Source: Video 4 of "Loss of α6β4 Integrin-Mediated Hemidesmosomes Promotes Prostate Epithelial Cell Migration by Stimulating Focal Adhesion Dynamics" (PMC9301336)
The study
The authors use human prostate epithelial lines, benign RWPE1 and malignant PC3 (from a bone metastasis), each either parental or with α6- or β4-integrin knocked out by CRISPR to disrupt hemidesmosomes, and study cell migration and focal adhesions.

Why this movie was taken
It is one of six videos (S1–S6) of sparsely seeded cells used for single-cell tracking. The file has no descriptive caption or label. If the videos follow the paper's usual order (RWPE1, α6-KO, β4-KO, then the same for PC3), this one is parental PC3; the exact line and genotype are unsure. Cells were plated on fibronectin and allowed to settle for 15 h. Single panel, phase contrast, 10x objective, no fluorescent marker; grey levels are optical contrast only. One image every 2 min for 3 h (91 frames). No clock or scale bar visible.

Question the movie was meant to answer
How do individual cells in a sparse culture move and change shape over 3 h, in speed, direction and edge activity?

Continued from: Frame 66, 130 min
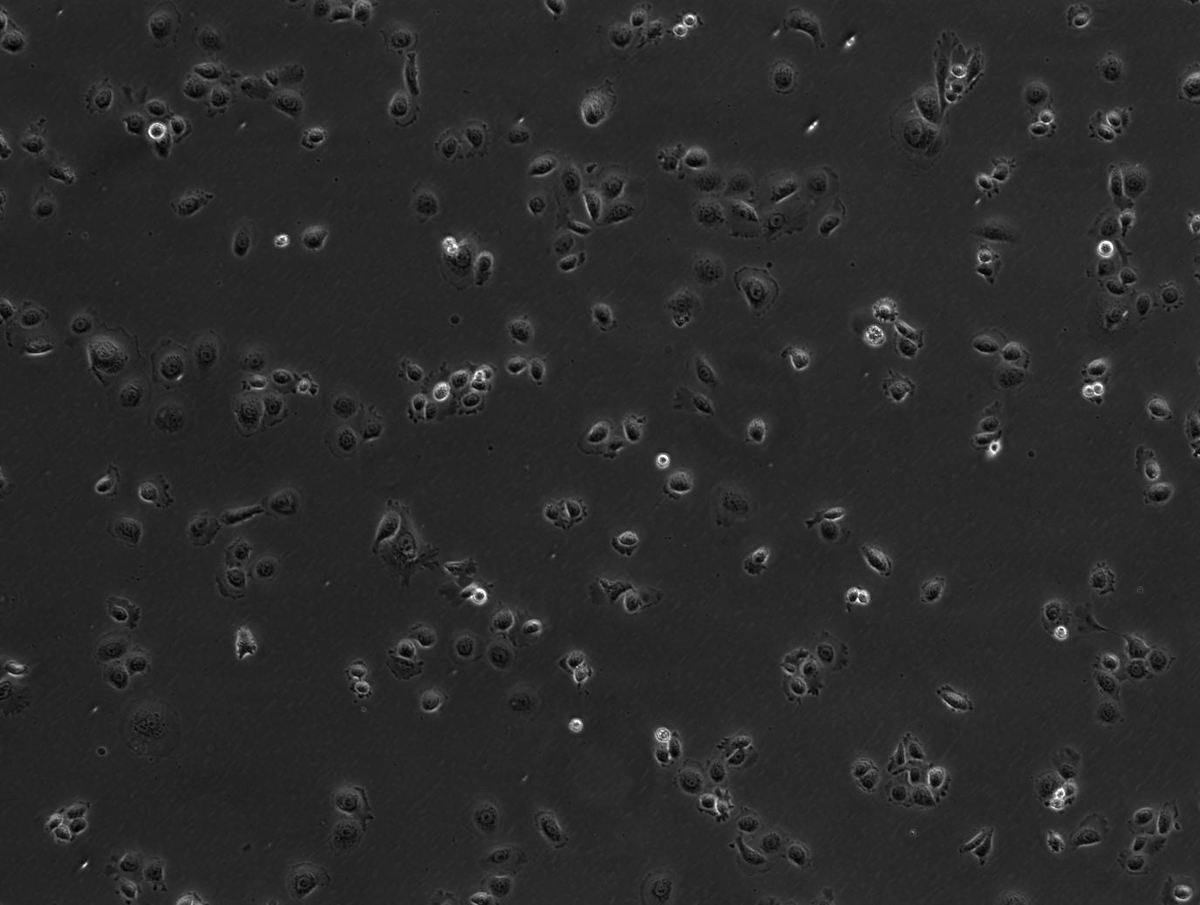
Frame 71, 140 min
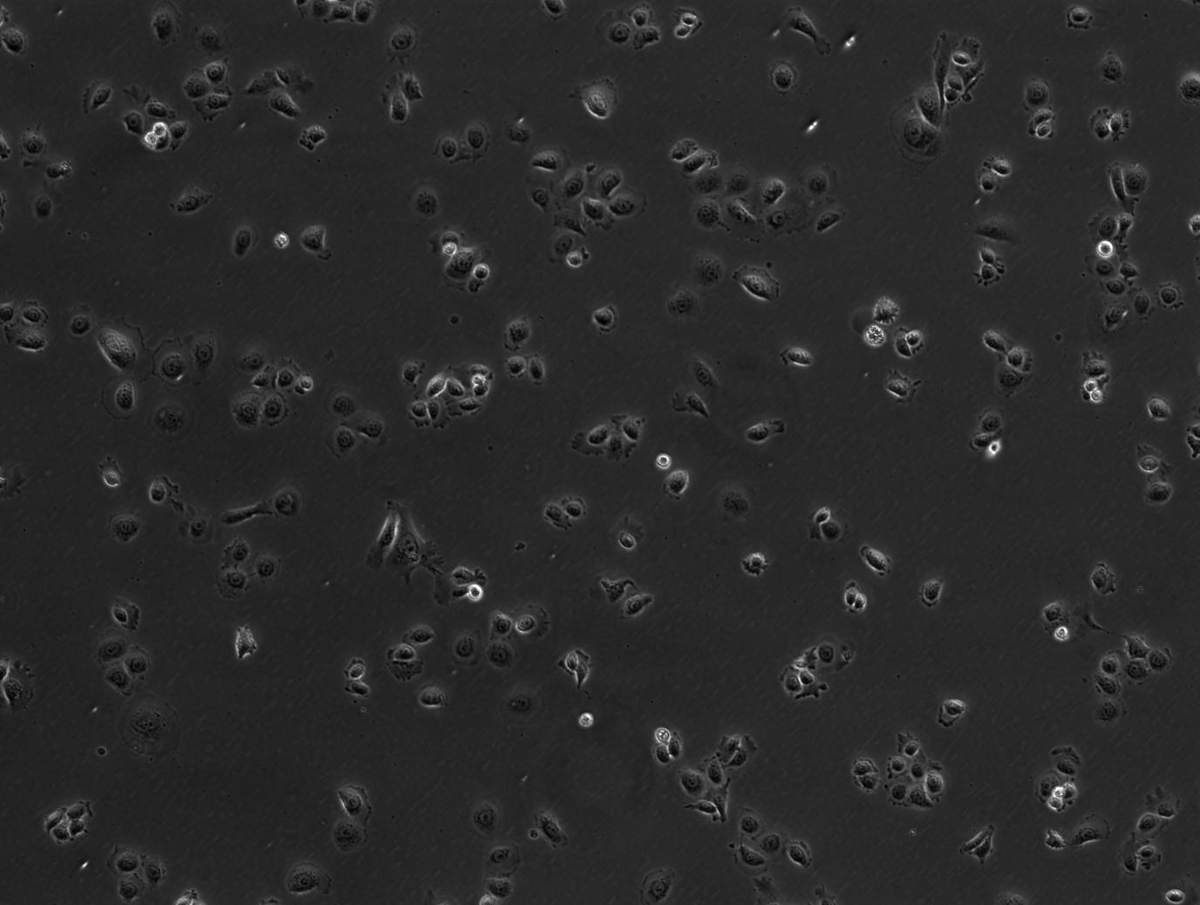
One waiting cell divides and another gives up its rounding. The sphere in the upper-left cluster is round at 130 min, oval by 132-134 and two-lobed by about 138. It had been round since about 58 min, so its mitosis lasted nearly 80 min, well over the usual 45-55. The sphere in the cluster left of centre instead lengthens and dims against a neighbour that was already there. No furrow forms, so its rounding was probably a transient contraction.

Older daughters keep recovering. In that same cluster the pair cleft by 44 min loses its brightness only now, about 90 min later. The top-edge pair, cleft by 98 min, dims and flattens about 40 min later. A bright pair near the right edge turns nearly 90°, as expected if new adhesions let it pull on the fibronectin. In the pair beside the large upper centre-left cell one daughter has finally spread while the other is still bright.

Protrusion can be much faster: a small bright cell below left of centre opens a broad lamella within about 6 min. By contrast, a long upper-left-centre cell shortens mostly between 138 and 140 min, suggesting abrupt loss of end adhesion under myosin tension. The large left-hand cell draws into a crescent again, but with its lamella on the side opposite to that at 110 min.

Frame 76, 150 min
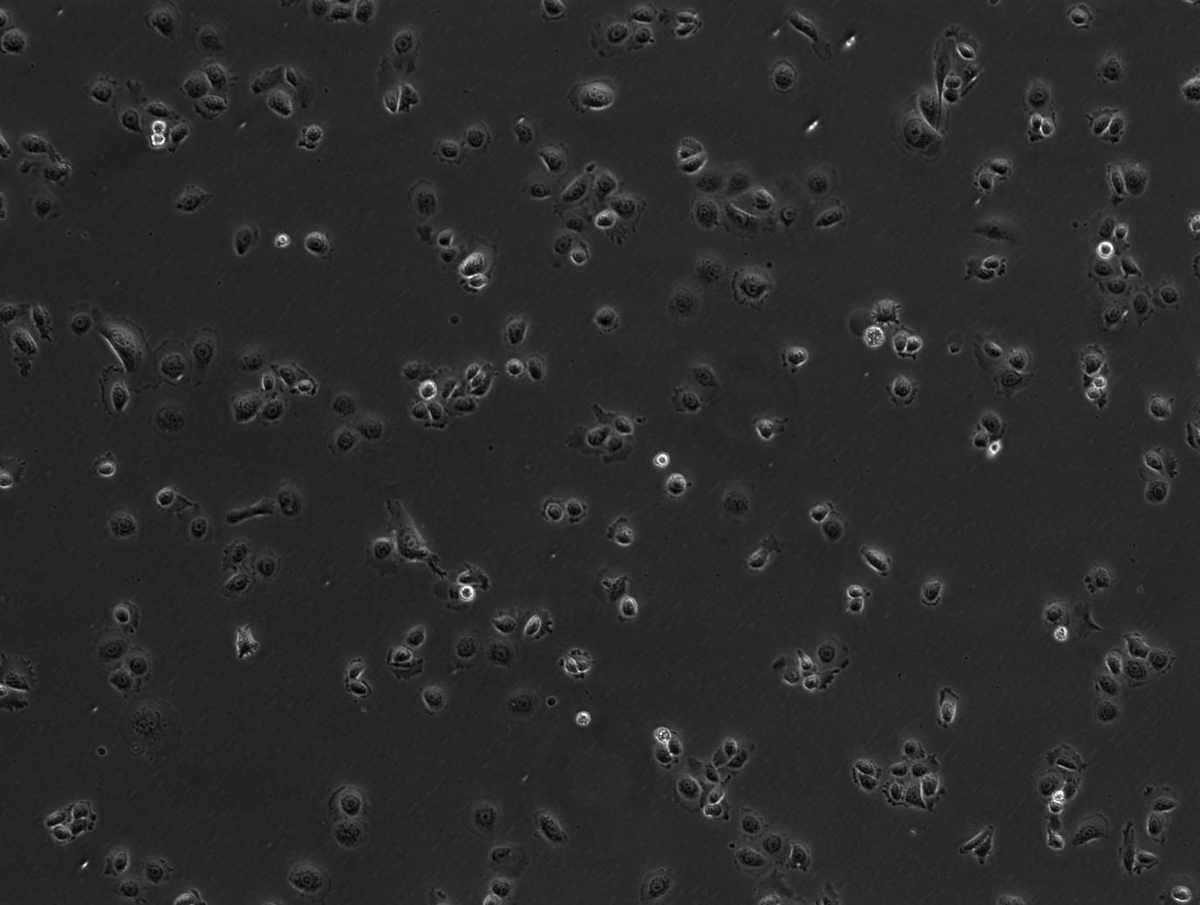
Contraction and rounding dominate this interval, and some of it may be preparation for division. In the cluster left of centre, the cell that had rounded and then flattened draws in again from about 144 min and is a smooth bright sphere by 148 min, so the same cell has rounded twice. An oval cell touching the small bright sphere near the centre also becomes rounder and brighter by 150 min. Both may be entering mitosis, but neither furrows, and transient rounding has misled me before.

Faster shortening suggests that adhesion at one end is failing under myosin tension: the long spindle beside the large triangular cell below left of centre becomes a compact body between 142 and 146 min, while its neighbour stays stretched and anchored. A tailed cell below centre likewise loses its tail and ends with a scalloped rim all round.

Other cells repolarise with little travel. The large left-hand cell holds its new crescent, with the lamella on what was its rear at 110 min, so it has reversed its axis nearly in place. A polarised upper-centre cell spreads a broad skirt, whereas a round cell right of centre elongates. The upper-left daughters, cleft by about 138 min, turn but remain bright, so they have yet to respread.

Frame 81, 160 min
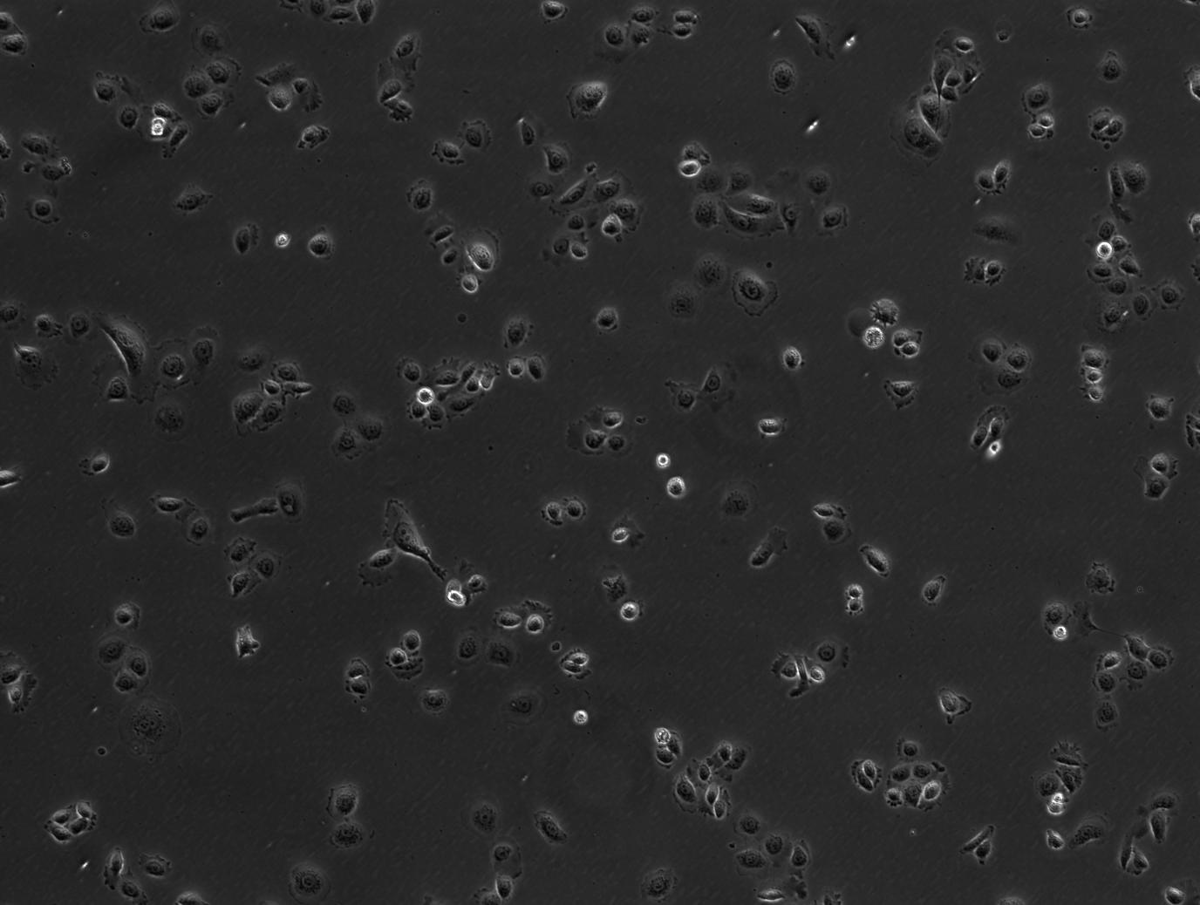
Cells are trading neighbours and shapes, with no convincing new furrow. The compact cell beside the large triangular cell below left of centre, which contracted between 142 and 146 min, now flattens into an oval with a scalloped lamella. Its earlier contraction was therefore reversible, probably a cycle of adhesion loss and renewed actin protrusion. The triangular cell stays stretched along its tail. A refractile sphere near the tail tip moves toward it and becomes oval only at 160 min; this could be anaphase elongation, or tension from contact.

The spheres in the cluster left of centre and near the centre stay round, so mitosis remains plausible. Another cell below centre rounds and brightens.

Left of the upper-central cluster, two overlapping cells separate by about 156 min, leaving a small round cell beside a larger one with a broad lamella. A lower-right spindle opens a fan, while a jagged cell right of centre contracts to a smooth oval. The upper-left daughters remain bright over 20 min after cleavage, in line with slow respreading.

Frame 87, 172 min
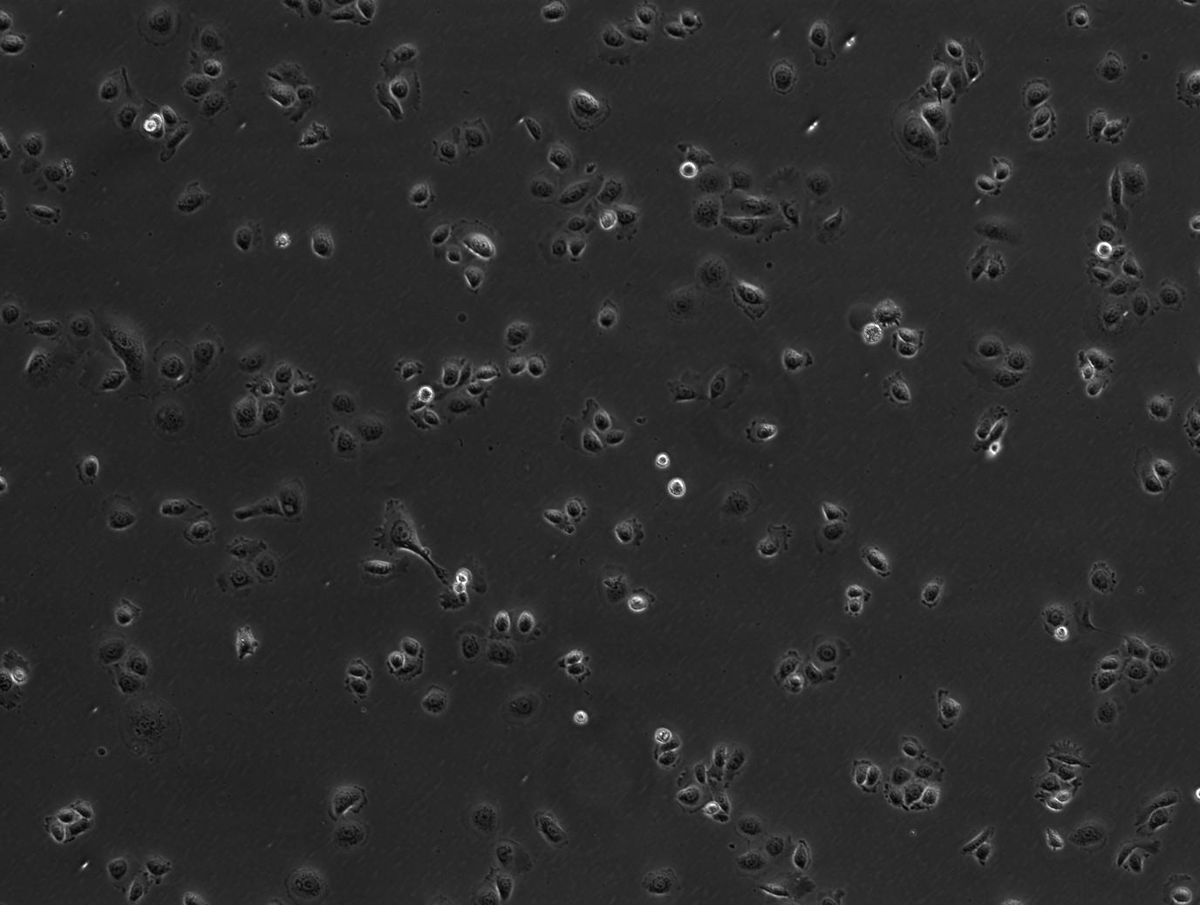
The refractile sphere at the tail tip of the large triangular cell has divided, so its oval shape at 160 min was probably anaphase elongation rather than tension from contact. It is cleft by 162-164 min and forms two bright lobes that swing around each other by 172 min, still rounded and weakly gripping the substrate. The spheres in the cluster left of centre and near the centre remain undivided. Beside the upper-central cluster, an oval cell becomes a bright sphere, perhaps entering mitosis.

The cell below centre that rounded up at 160 min instead flattens into an oval with a scalloped rim, so its rounding was probably transient contraction. The compact cell under the large upper centre-left cell loses its halo and becomes angular, probably as new adhesions let it spread. Conversely, the upper-centre cell with a broad skirt narrows to a pointed shape, and a pair below the triangular cell draws in its margins, so actomyosin contraction is again reversing protrusion with little travel.

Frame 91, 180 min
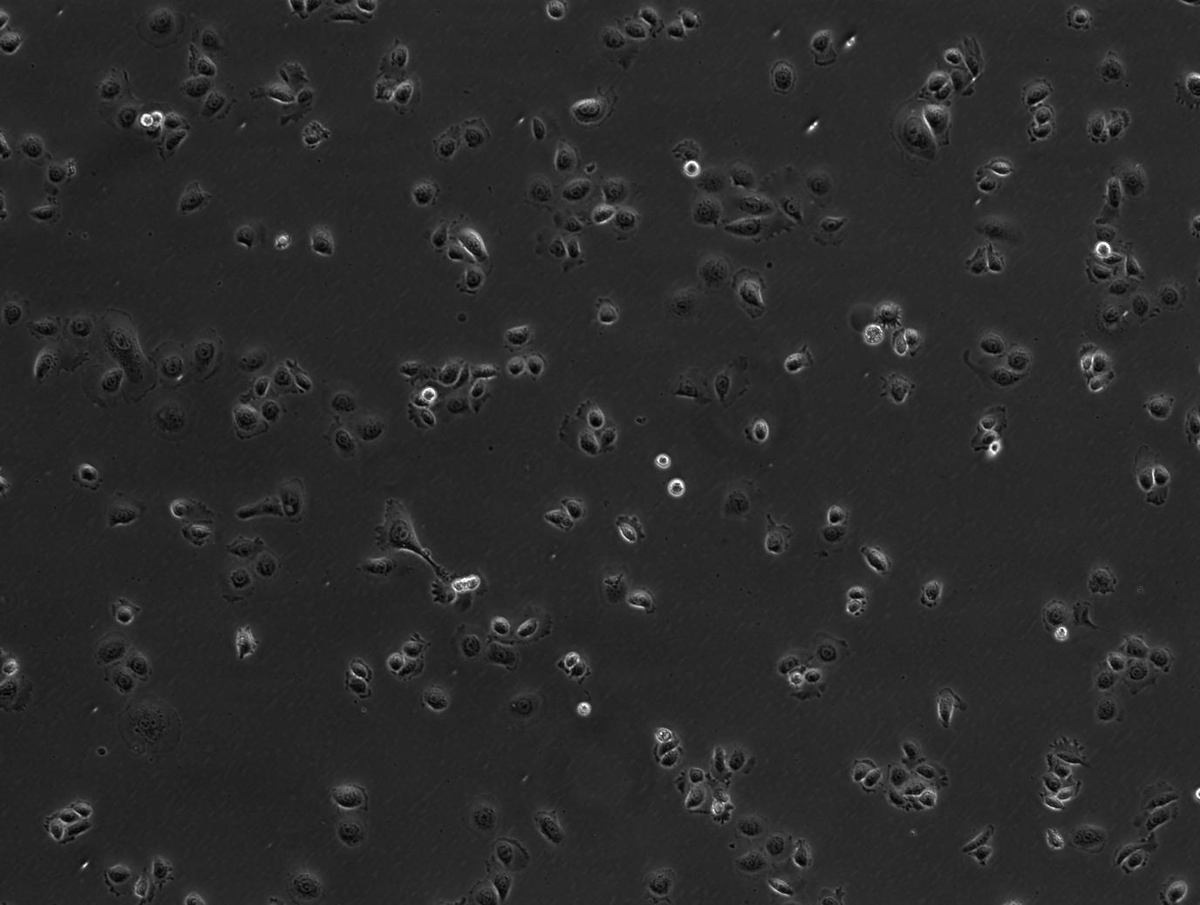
The cells end the movie as they began, reshaping faster than they travel. Below centre-left, one of two compact neighbours opens a broad lamella within about 4-6 min, probably by Arp2/3-driven actin assembly, while its partner stays compact. Conversely, a cell below and right of centre collapses its curved front into a thin process by 176 min, and a cell right of centre pulls in its pointed end and turns into a smooth oval, as expected when myosin contraction overtakes weak adhesions.

The daughters at the triangular cell's tail swing nearly 90° and line up end to end, still bright and poorly spread; the tail holds. The upper-left daughters come to lie side by side, unspread over 40 min after cleavage. The spheres near the centre, left of centre and beside the upper-central cluster never furrow, nor does one near the right edge that has been round since about 42 min, so their fate stays open.

Over 3 h, protrusions and polarity usually proved short-lived, with no shared direction. The cells that can be followed shifted by a median of only about a tenth of their own diameter per hour. Absolute speed needs a scale, and the genotype cannot be inferred from these shapes.

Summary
These prostate epithelial cells, probably parental PC3, seem to move through competition between actin-driven protrusion and myosin-driven contraction, with adhesions probably deciding which wins; none of these molecules is labelled. Lamellae opened within about 4-6 min, but often shrank before the body followed. The large left-hand cell formed a tail, lost it at 90-92 min, then between about 122 and 138 min moved its broad lamella to the opposite side, reversing its axis almost in place.

Division repeatedly interrupted spreading. Cells rounded, waited, then elongated and cleaved within minutes. I count at least 18 cleavages: 16 by 98 min, including four at 90-98 min, and only two later, by about 138 and 162-164 min. Daughters flattened after roughly 25-60 min, but pairs pressed against other cells took about 65-95 min, probably because adhesions had to be rebuilt in little space. Some rounding was reversible: a cell left of centre rounded by 118 min, flattened by 140 and rounded again by 148 without dividing. Free bodies all drifted one way, so they were carried by flow.

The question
Partly answered. Edge activity is clear: cells extend, withdraw and reorient protrusions within minutes, as in the abrupt shortening at 142-146 min and the lamella opened at 172-180 min. Direction is clear: attached cells had no shared heading and polarity rarely lasted. Speed is answered only in relative terms. In 133 one-hour tracks net movement was a median of 0.08 cell diameters, 0.24 at the 90th percentile and 0.75 at most. These tracks favour cells whose outline stays simple, so fast or colliding cells are under-counted. The same tracking in companion Video 1, with smaller, rounder cells, gave a median of 0.24 diameters, so the method does detect movement. There is no scale bar for absolute speed, and the effect of integrin loss cannot be judged without confirmed genotypes.

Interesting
First, mitotic rounding was fairly uniform, about 42-58 min to cleavage in the eight cells with typical timing, but not in all. The upper-left cell took nearly 80 min, the cell at the triangular cell's tail tip about 100 min, and a sphere near the right edge, round since about 42 min, never cleaved by 180. Elsewhere one PC3 cell took 60 min in low light and one 115 min in strong light (PMC8718804). A spindle-checkpoint delay could explain the outliers. The timing is fairly sure, the cause a guess. Test with labelled histone and tubulin plus an MPS1 inhibitor.

Second, divisions thinned out after 98 min, because few cells rounded up between about 60 and 145 min. This could be chance, partial synchrony from plating, or a stress delay before mitosis. The counts are fairly sure but small. Test with a longer movie, a cell-cycle reporter and different light doses.

Third, sisters often respread unequally: in the pair cleft by 58 min one daughter was flat at 98 min, while the other stayed thicker until about 122. Unequal inheritance of adhesion remnants, or local access to fibronectin, could explain it. The asymmetry is fairly sure, the mechanism a guess. Test with paxillin-GFP and active-β1-integrin imaging on isolated, micropatterned cells.

